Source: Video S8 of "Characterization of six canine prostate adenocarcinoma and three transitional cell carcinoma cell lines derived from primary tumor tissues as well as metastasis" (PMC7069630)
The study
The authors profile nine cell lines grown from dog prostate and bladder tumours, looking at marker proteins, cell shape, growth and response to drugs, and compare the lines with the original tumour tissue where it was available.

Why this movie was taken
It is one of nine movies, one per cell line, recording morphology and growth in culture. This one shows TCC1509, established from prostate tissue of a dog diagnosed with transitional cell carcinoma. The movies describe ordinary culture; no drug treatment is described for them. Cells were seeded at 7,500 per well in a 96-well plate and kept under heated, humidified, CO2-regulated conditions. Single panel, greyscale transmitted light, no fluorescent marker, 100x magnification. The same position was imaged every 15 min; the caption says 72 h, and the printed clock (top right, days:hours:minutes:seconds) runs from 0 to about 69 h. Many file frames are repeats. Scale bar 100 µm (bottom right).

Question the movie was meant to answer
What do these cells look like, and how do they attach, arrange themselves and grow over about three days in culture?

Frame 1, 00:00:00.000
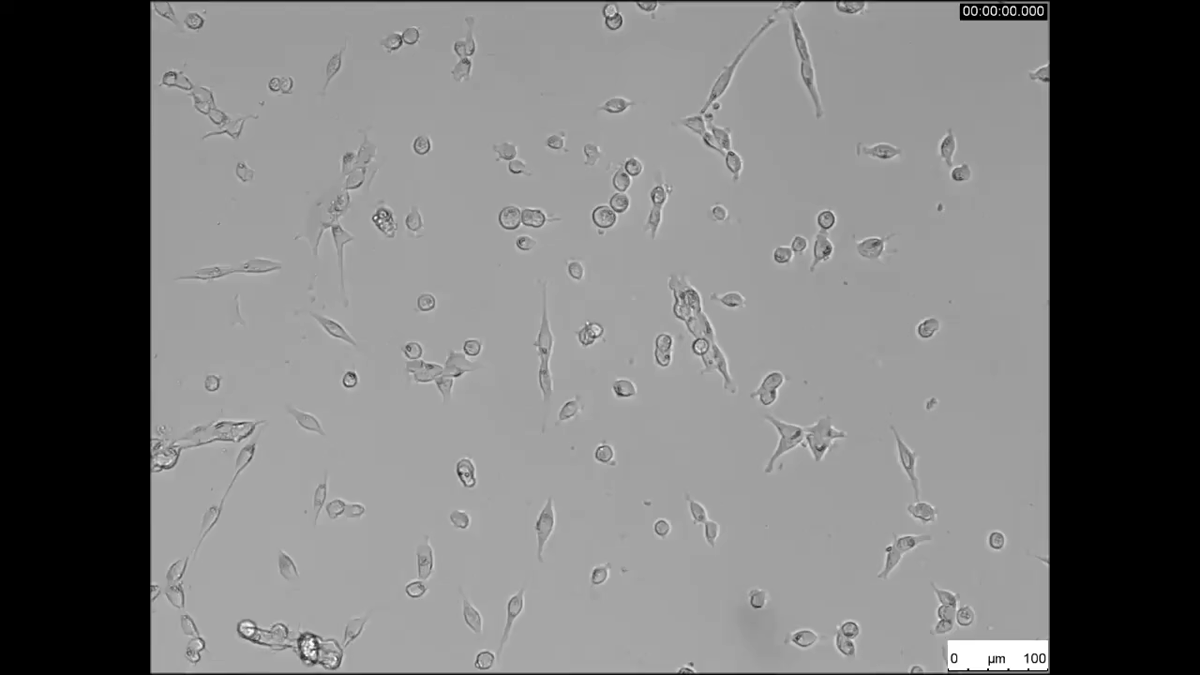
TCC1509 is a line of malignant epithelial cells, established from the prostate of a dog diagnosed with transitional cell carcinoma. In other work this line shows remarkably high expression of the mesenchymal marker vimentin, and its culture behaviour is described as highly mobile, weakly adherent and prone to form spheroids (PMC8812184). In adherent carcinoma cultures generally, a suspended cell settles as a sphere, binds adsorbed matrix proteins through integrins, and then pushes out actin-driven protrusions that flatten it; it rounds up again to divide. With no drug present, the movie asks how these cells balance spreading, migration, cell-cell adhesion and proliferation over three days.

At clock zero the population is sparse and already partly attached, so the recording probably began some hours after seeding. Many cells are round and sharply outlined, so weakly spread; whether they are still settling, loosely adherent by nature, mitotic or dying cannot be settled from one frame. Others have polarised into spindles with tapered processes at both ends, and a few are broader, with several protrusions. Cells also touch in pairs, short chains and small clusters, and at the lower left long thin processes link spindle cells end to end. These groups may be cells that were never fully separated at passage, recent daughters, or early contacts. A few coarse, granular clumps probably include dying cells. Most of the substrate is still bare, leaving ample room to spread and divide.

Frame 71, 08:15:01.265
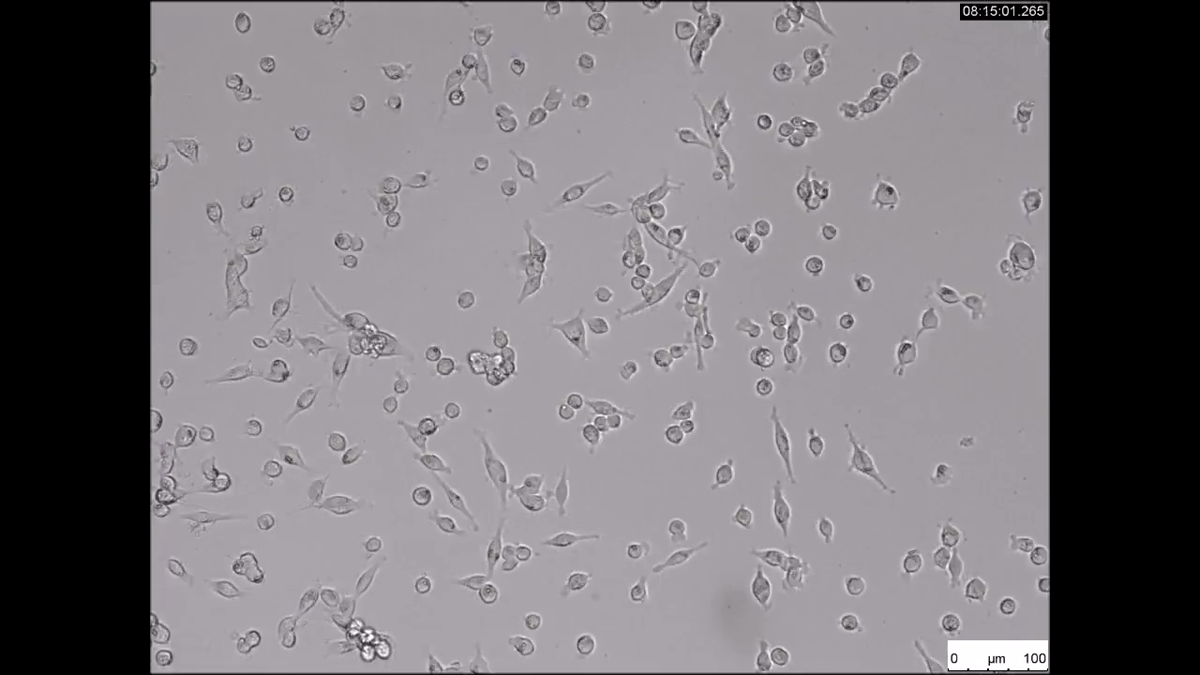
The TCC1509 population becomes markedly denser over these eight hours without settling into a flat epithelial sheet. Cell-covered area rises about 1.6-fold, and division is part of the reason. Isolated cells round up to about 18–20 µm, stay round for as long as 75 minutes, and are then replaced within one 15-minute step by two smaller touching daughters, at about 01:00, 01:45, 03:15, 06:15 and 07:30. Daughters of the first division elongate again within about half an hour. Late-settling cells and migration into the field could add to the rise, as could a shift of the whole field by about 55 µm after the first image.

The cells are also highly motile and change form quickly. A round cell can become a spindle within 15 minutes, as two do between 03:15 and 03:30, and spindles round up as fast. Persistent round cells therefore need not be late attachers; loose adhesion with repeated rounding and re-spreading is normal here. The long end-to-end spindle chains at the lower left have broken up, and new short chains and clusters have formed elsewhere, so contacts look labile, probably with weak or quickly remodelled junctions. Bright granular clumps persist among attached cells and probably include dying cells, yet loss is clearly outweighed by gain.

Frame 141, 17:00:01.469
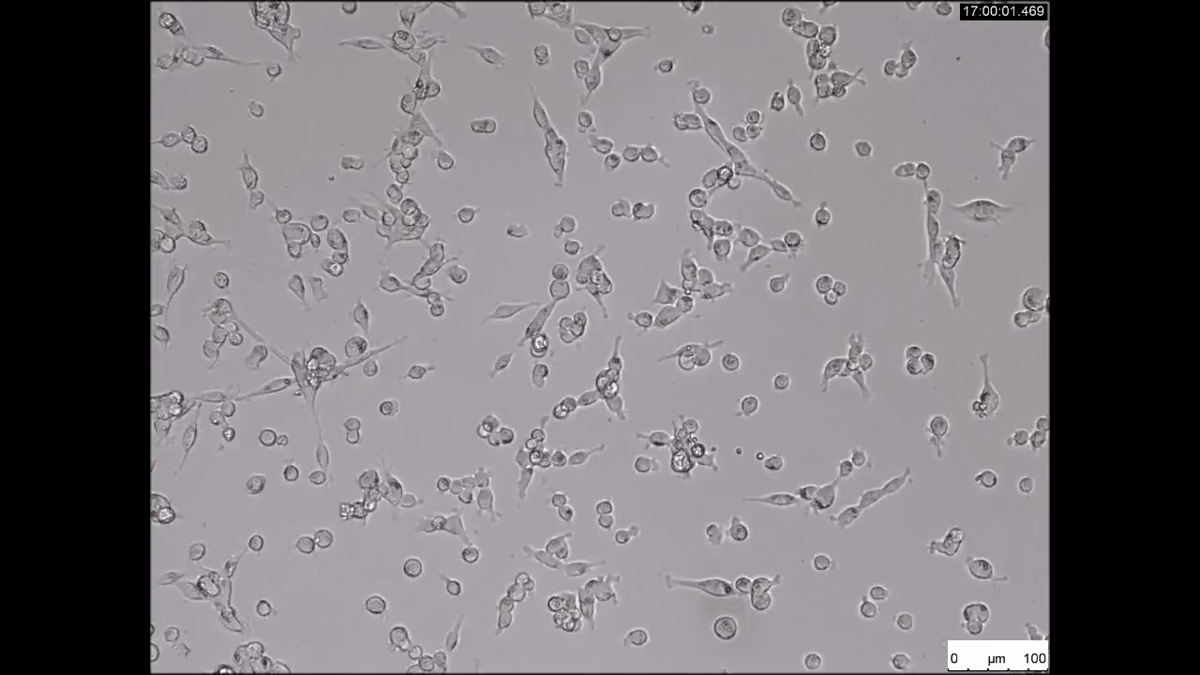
TCC1509 cells are now gathering into multicellular groups rather than spreading evenly over the free substrate. Covered area rises only about 1.3-fold over these nearly nine hours, but more cells sit in chains, rosettes and compact clusters separated by bare lanes. Because cells keep crawling, chance collisions followed by cell-cell adhesion probably drive much of this. Daughters that stay together add to it: a cell that has stayed round for at least an hour divides by 09:30, and its two daughters re-spread as spindles joined end to end by 10:30, a short chain made by division alone.

Most contacts remain short-lived: a row of round cells briefly bridges two clumps, then is gone. One group, however, endures throughout. Refractile, rounded cells there sit on or among elongated cells, and the group ends as a star, with spindle cells and processes roughly 100 µm long radiating from it. My earlier "labile" reading therefore needs qualifying: some junctions hold while their members rearrange. Such long processes suggest anchored tips under actomyosin tension, though force is not measured here.

Round and spindle forms still coexist, supporting persistently loose attachment.

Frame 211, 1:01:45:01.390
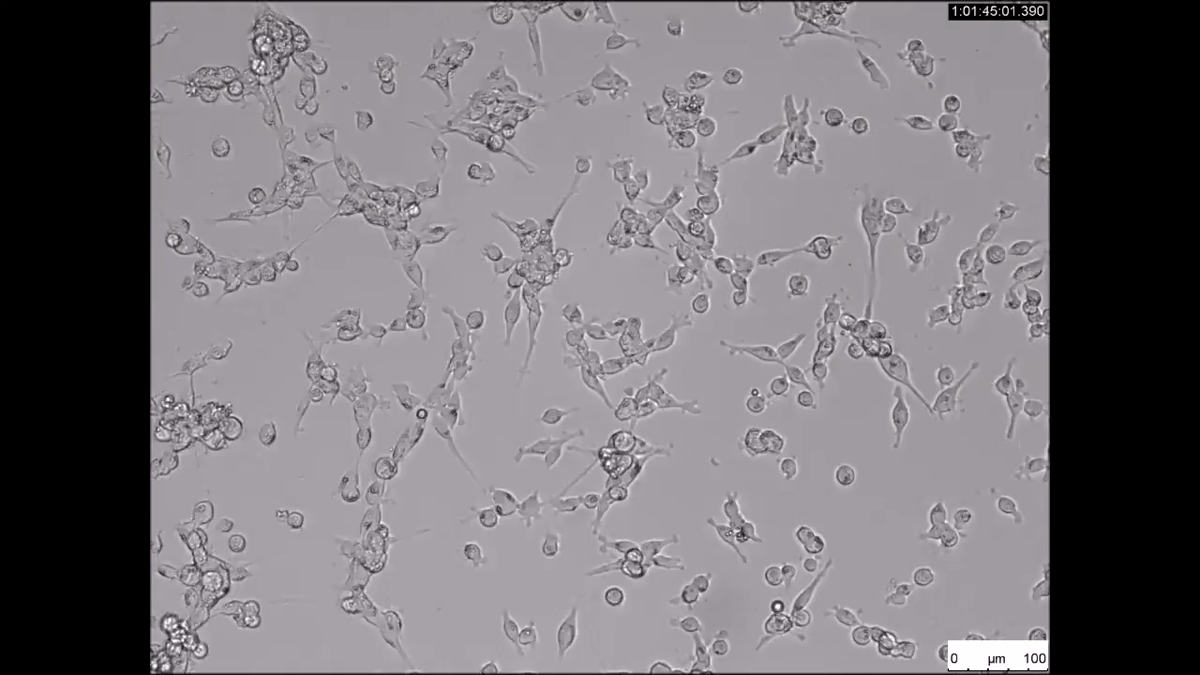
TCC1509 cells are shifting from a scatter of singles and pairs to a patchwork of cohesive clusters joined by strands. Far fewer cells now stand alone, and most of the gain in cell material lies inside groups, where overlap makes counting unreliable, so proliferation is likely but not measured.

Groups grow partly by fusing whole. The star-shaped cluster that lasted through the previous interval loses its long processes, compacts and appears to merge with its neighbour at the left edge into one large mound of rounded cells. Cell-cell adhesion plus actomyosin contraction, outcompeting grip on the substrate, would explain this; the retracting processes could have helped draw the groups together.

Merging is not one-way, though. A broad group in mid-field assembles, then loosens, and spindle strands elsewhere form and dissolve within hours. Cohesion is therefore strengthening overall while individual contacts stay remodelable. Bare lanes remain even as cells accumulate, so no epithelial sheet is forming.

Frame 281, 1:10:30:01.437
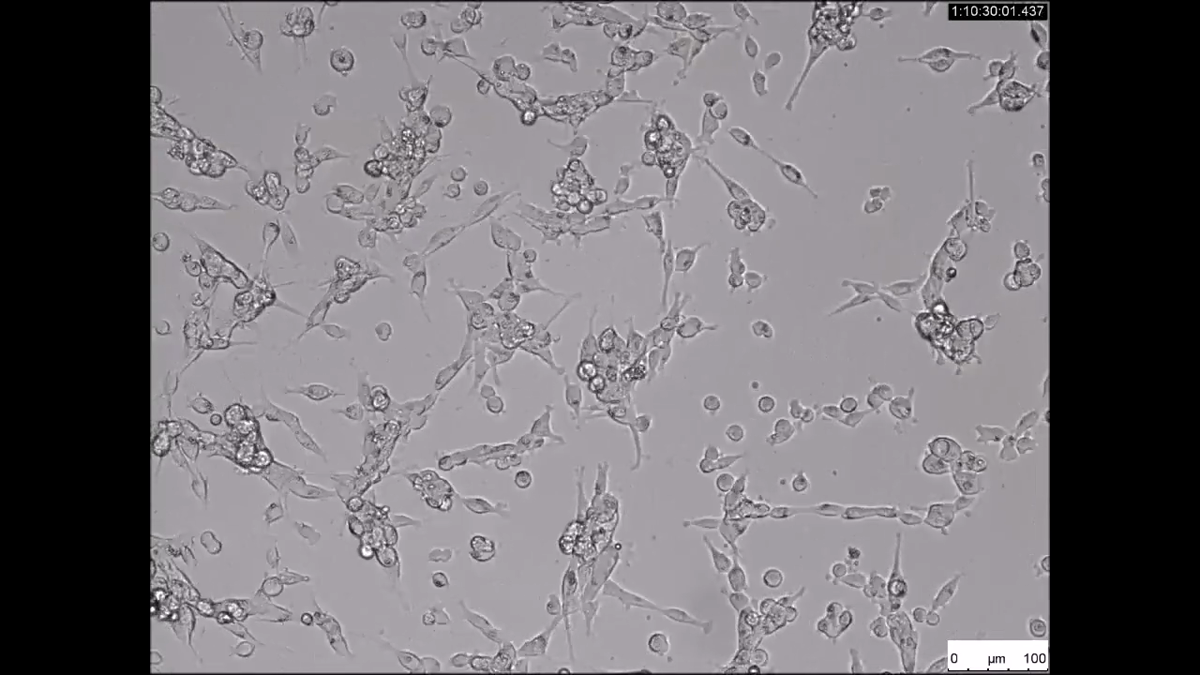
TCC1509 clusters now behave as contractile, reversible aggregates, alternating between compact mounds and spread forms. The left-edge mound persists throughout. It tightens for about four hours, then spindle cells and processes extend from its margin onto the substrate. A group near the upper right similarly rounds into a spheroid, loosens about three hours later, and appears to end with a long tapered tail. This qualifies my earlier view that cohesion simply outcompetes substrate grip: the balance probably swings both ways as integrin adhesions and actomyosin tension are remodelled.

The strands turn over faster. A long arch of cells forms, then breaks within about 90 minutes, while cells at its right-hand end gather into a dense group that later compacts. Near the end, a new file of spindle cells, roughly 200 µm long, links two groups. Pulling along such bridges probably helps gather cells, though crawling could do the same.

Proliferation continues alongside: a large isolated round cell divides by about 1:02:15 into two daughters that stay in contact for at least half an hour. Covered area rises by about a fifth while mounds also thicken, so cell material is increasing, although wide bare areas remain and overlap hides the cell number.

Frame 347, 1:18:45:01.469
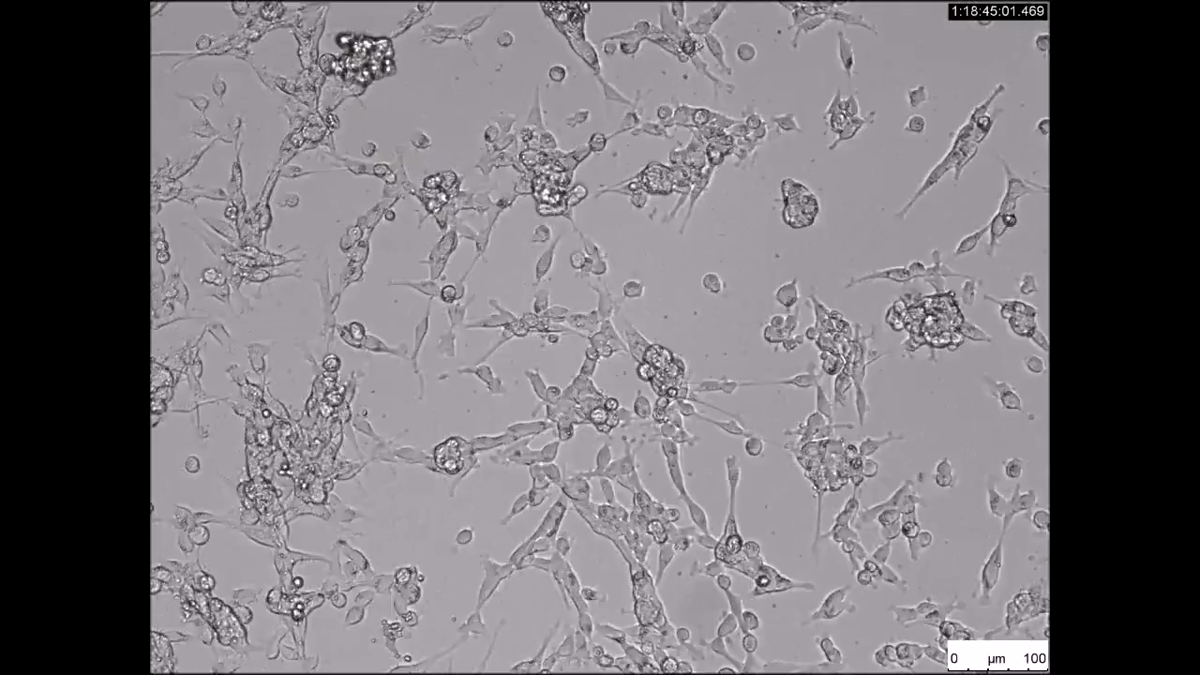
TCC1509 cells now form a branching network of mounds joined by spindle-cell strands, while individual nodes move, fuse and reopen. Near the top left, a loose group compacts within a few hours and ends as a highly refractile, nearly spheroidal aggregate about 100 µm from where it began, so a multicellular group can travel as it rounds up. In mid-field, two dense groups touch and become one mound with spindle arms by about 1:16:00, and that mound persists. The right-hand mound also survives throughout, tightest near 1:16:00 and broader again later.

The mid-left mound instead opens into elongated strands and then a broad, loose patch, which supports reversible contraction and integrin-based re-spreading.

One earlier inference weakens: the 200 µm bridge snaps within about half an hour, and its middle cells are drawn onto one end group by 1:11:45, yet the two end groups stay as far apart as before. A bridge can therefore fail and be taken up by one partner without pulling the groups together. Crawling and collision probably matter as much as traction. Covered area again rises by about a fifth, and the lower field gains most visibly, consistent with growth, but migration and overlap prevent attributing it to division.

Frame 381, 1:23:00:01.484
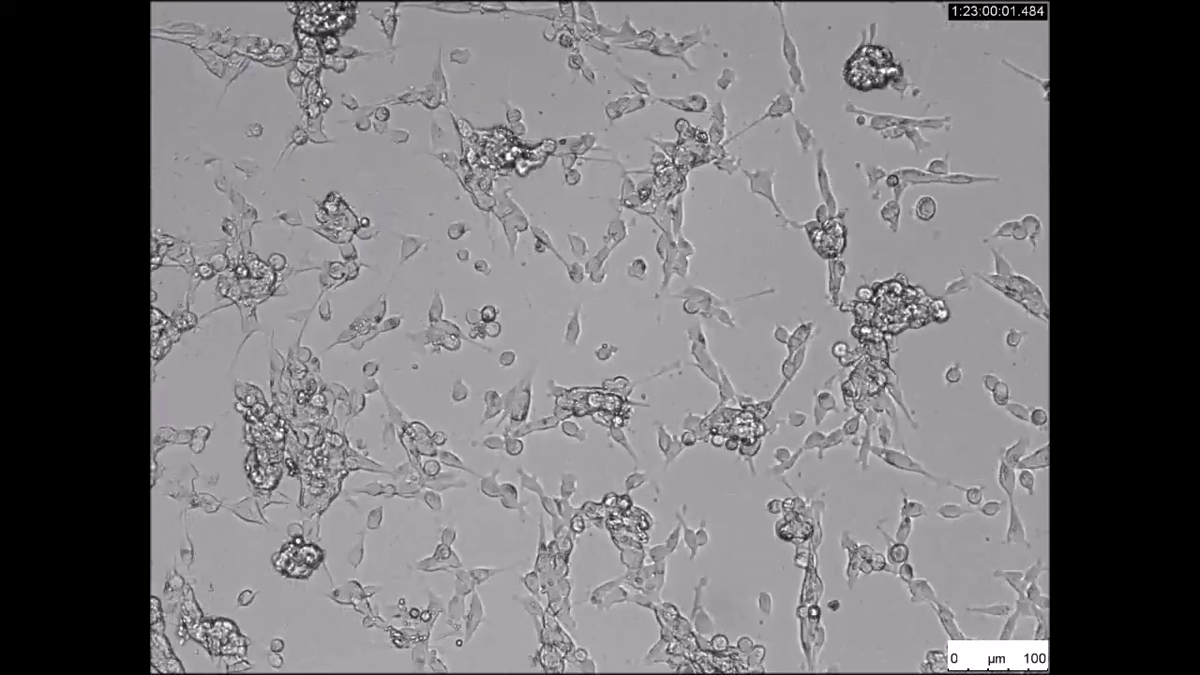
TCC1509 groups are coarsening: neighbouring islands merge while much of the mid-field strand network breaks apart. On the right, a loose middle group keeps spindle-cell links to the group below, meets the large right-hand mound by about 1:21:30, and the lower group then closes up, leaving one continuous column. Because the links persist as the gap shrinks, traction is plausible here, so my last note leaned too far toward chance collision; crawling could still contribute.

Compaction and re-spreading run in parallel, even in one aggregate. The small isolated aggregate near the upper right takes on long spindle processes by 1:20:15, closes into a dense spheroid by 1:21:30, and carries spindle cells at its margin again by 1:22:30. Compact aggregates thus remain adhesive rather than being simply dying debris. A lower-left group rounds up by the end. In mid-field, a mound tightens around 1:19:30, then broadens, extends spindle arms and ends roughly 100 µm away.

Division has not stopped: an isolated round cell near the top edge splits by 1:19:45 into two daughters. Covered area nevertheless stays flat over these four hours, so any gain in number is hidden by compaction.

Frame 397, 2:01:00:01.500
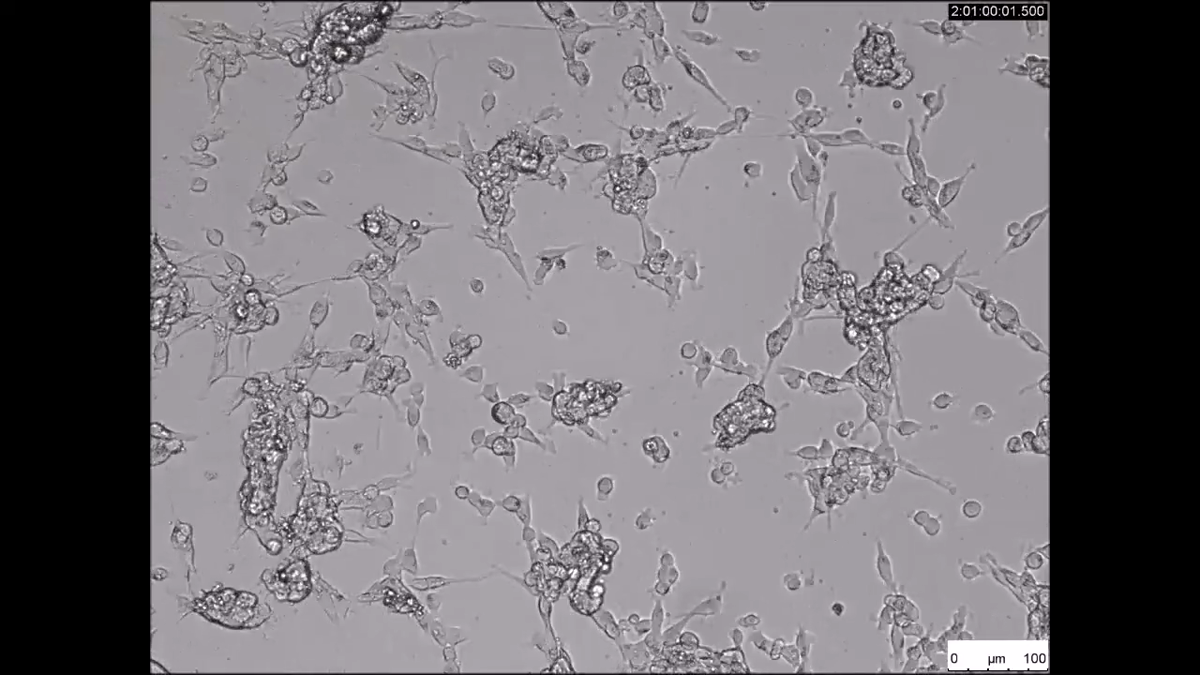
TCC1509 groups keep coarsening, and in these two hours fusion happens together with retraction of their spindle-cell arms. On the right, the small spheroid tethered by a spindle link moves onto the large mound within about an hour and stays attached. In the lower mid-field, a rounded group and the adjacent cell column close up into one mound. Shortening around persistent links again fits actomyosin traction, with crawling an alternative.

The broad mid-left patch does not simply contract as a unit: by about 2:00:00 it has separated into a compact column and a rounded mound, opening a bare lane between them. Cells probably pull towards competing centres, and the weakest contacts yield. Beside it, a long strand elongates until about 2:00:30, then breaks within half an hour as cells near its upper end cluster.

The upper-right spheroid loosens and regains short processes, supporting reversible compaction. I cannot identify net growth or a traceable division here.

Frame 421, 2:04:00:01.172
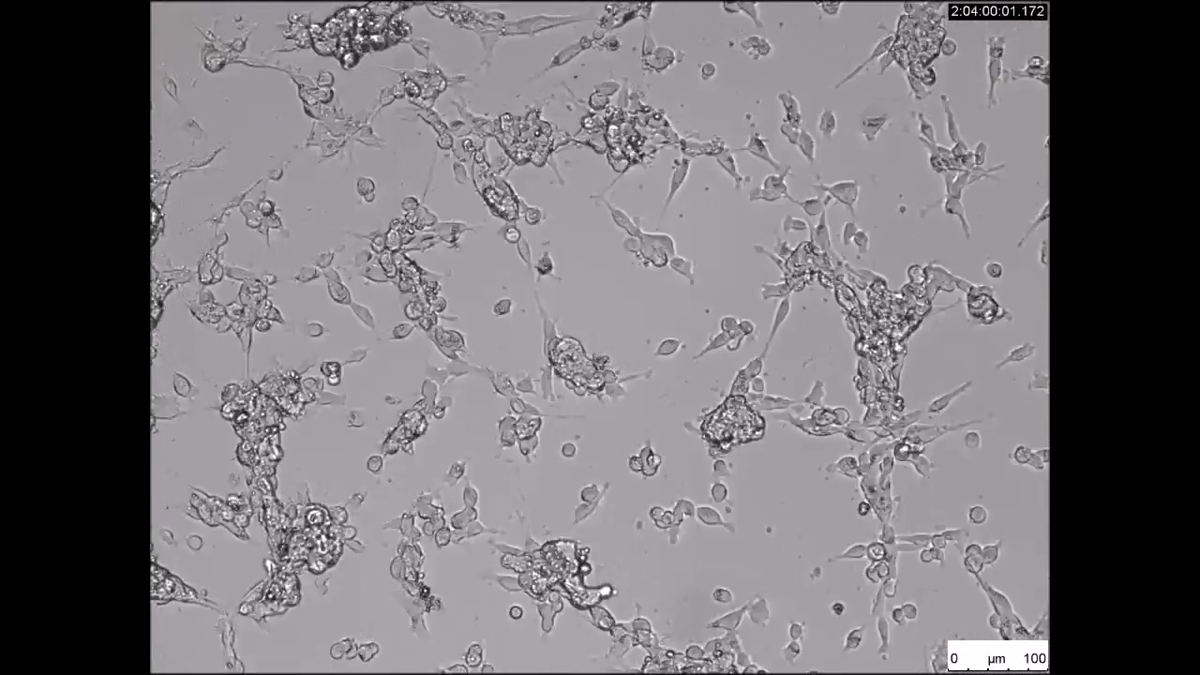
TCC1509 cells now redistribute within joined masses, so fusion does not end in one compact ball. At the lower left, the small spheroid attaches to the rounded mound by about 2:02:00, and the column closes onto the mound by 2:02:30. The split in my last note was therefore temporary. The column's middle then thins while cells gather at its top and base, probably because tension and crawling draw them toward both ends. A loose group from the left edge reaches the column by 2:03:30, whereas another touches the small spheroid around 2:02:00 but soon parts from it, so contact alone does not guarantee lasting adhesion.

On the right, the mound opens into a branched column, and the group below it disperses into spindle strands, consistent with renewed substrate grip. The upper-right aggregate also loosens and sends out a long process. In mid-field, a cell arc attached to the mound breaks within half an hour. Overlap and exchange at the edges still hide any net growth.

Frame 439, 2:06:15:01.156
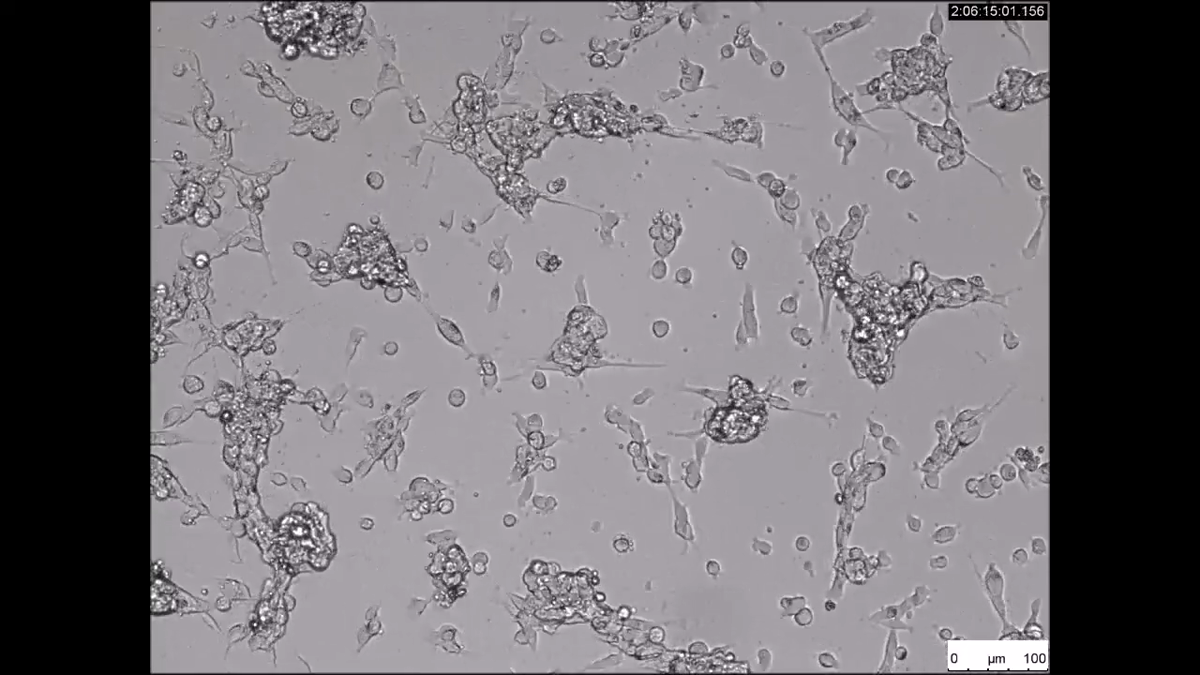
TCC1509 strands are now resolving into separate compact nodes, as cells draw toward local centres and the weakest links give way. The loose mid-left strand gathers its upper cells into a dense mound within about an hour, while its tail stretches into a sparse spindle file. On the right, the branched column takes in the small aggregate on its arm. Its lower end then shortens, and the link to the strands below, still visible near 2:05:45, is gone by 2:06:15. A loose lower-left arc likewise splits into two clusters by about 2:05:00. Actomyosin contraction outpulling thin junctions would explain this, though crawling could contribute.

The mid-field spheroid loses its links by 2:04:45, rounds up, then extends new processes by the end, so it remains able to grip the substrate. The left-edge group parts from the lower-left column, another reversible contact, yet the column and mound stay joined. Many rounded single cells persist between nodes; net growth remains unresolved.

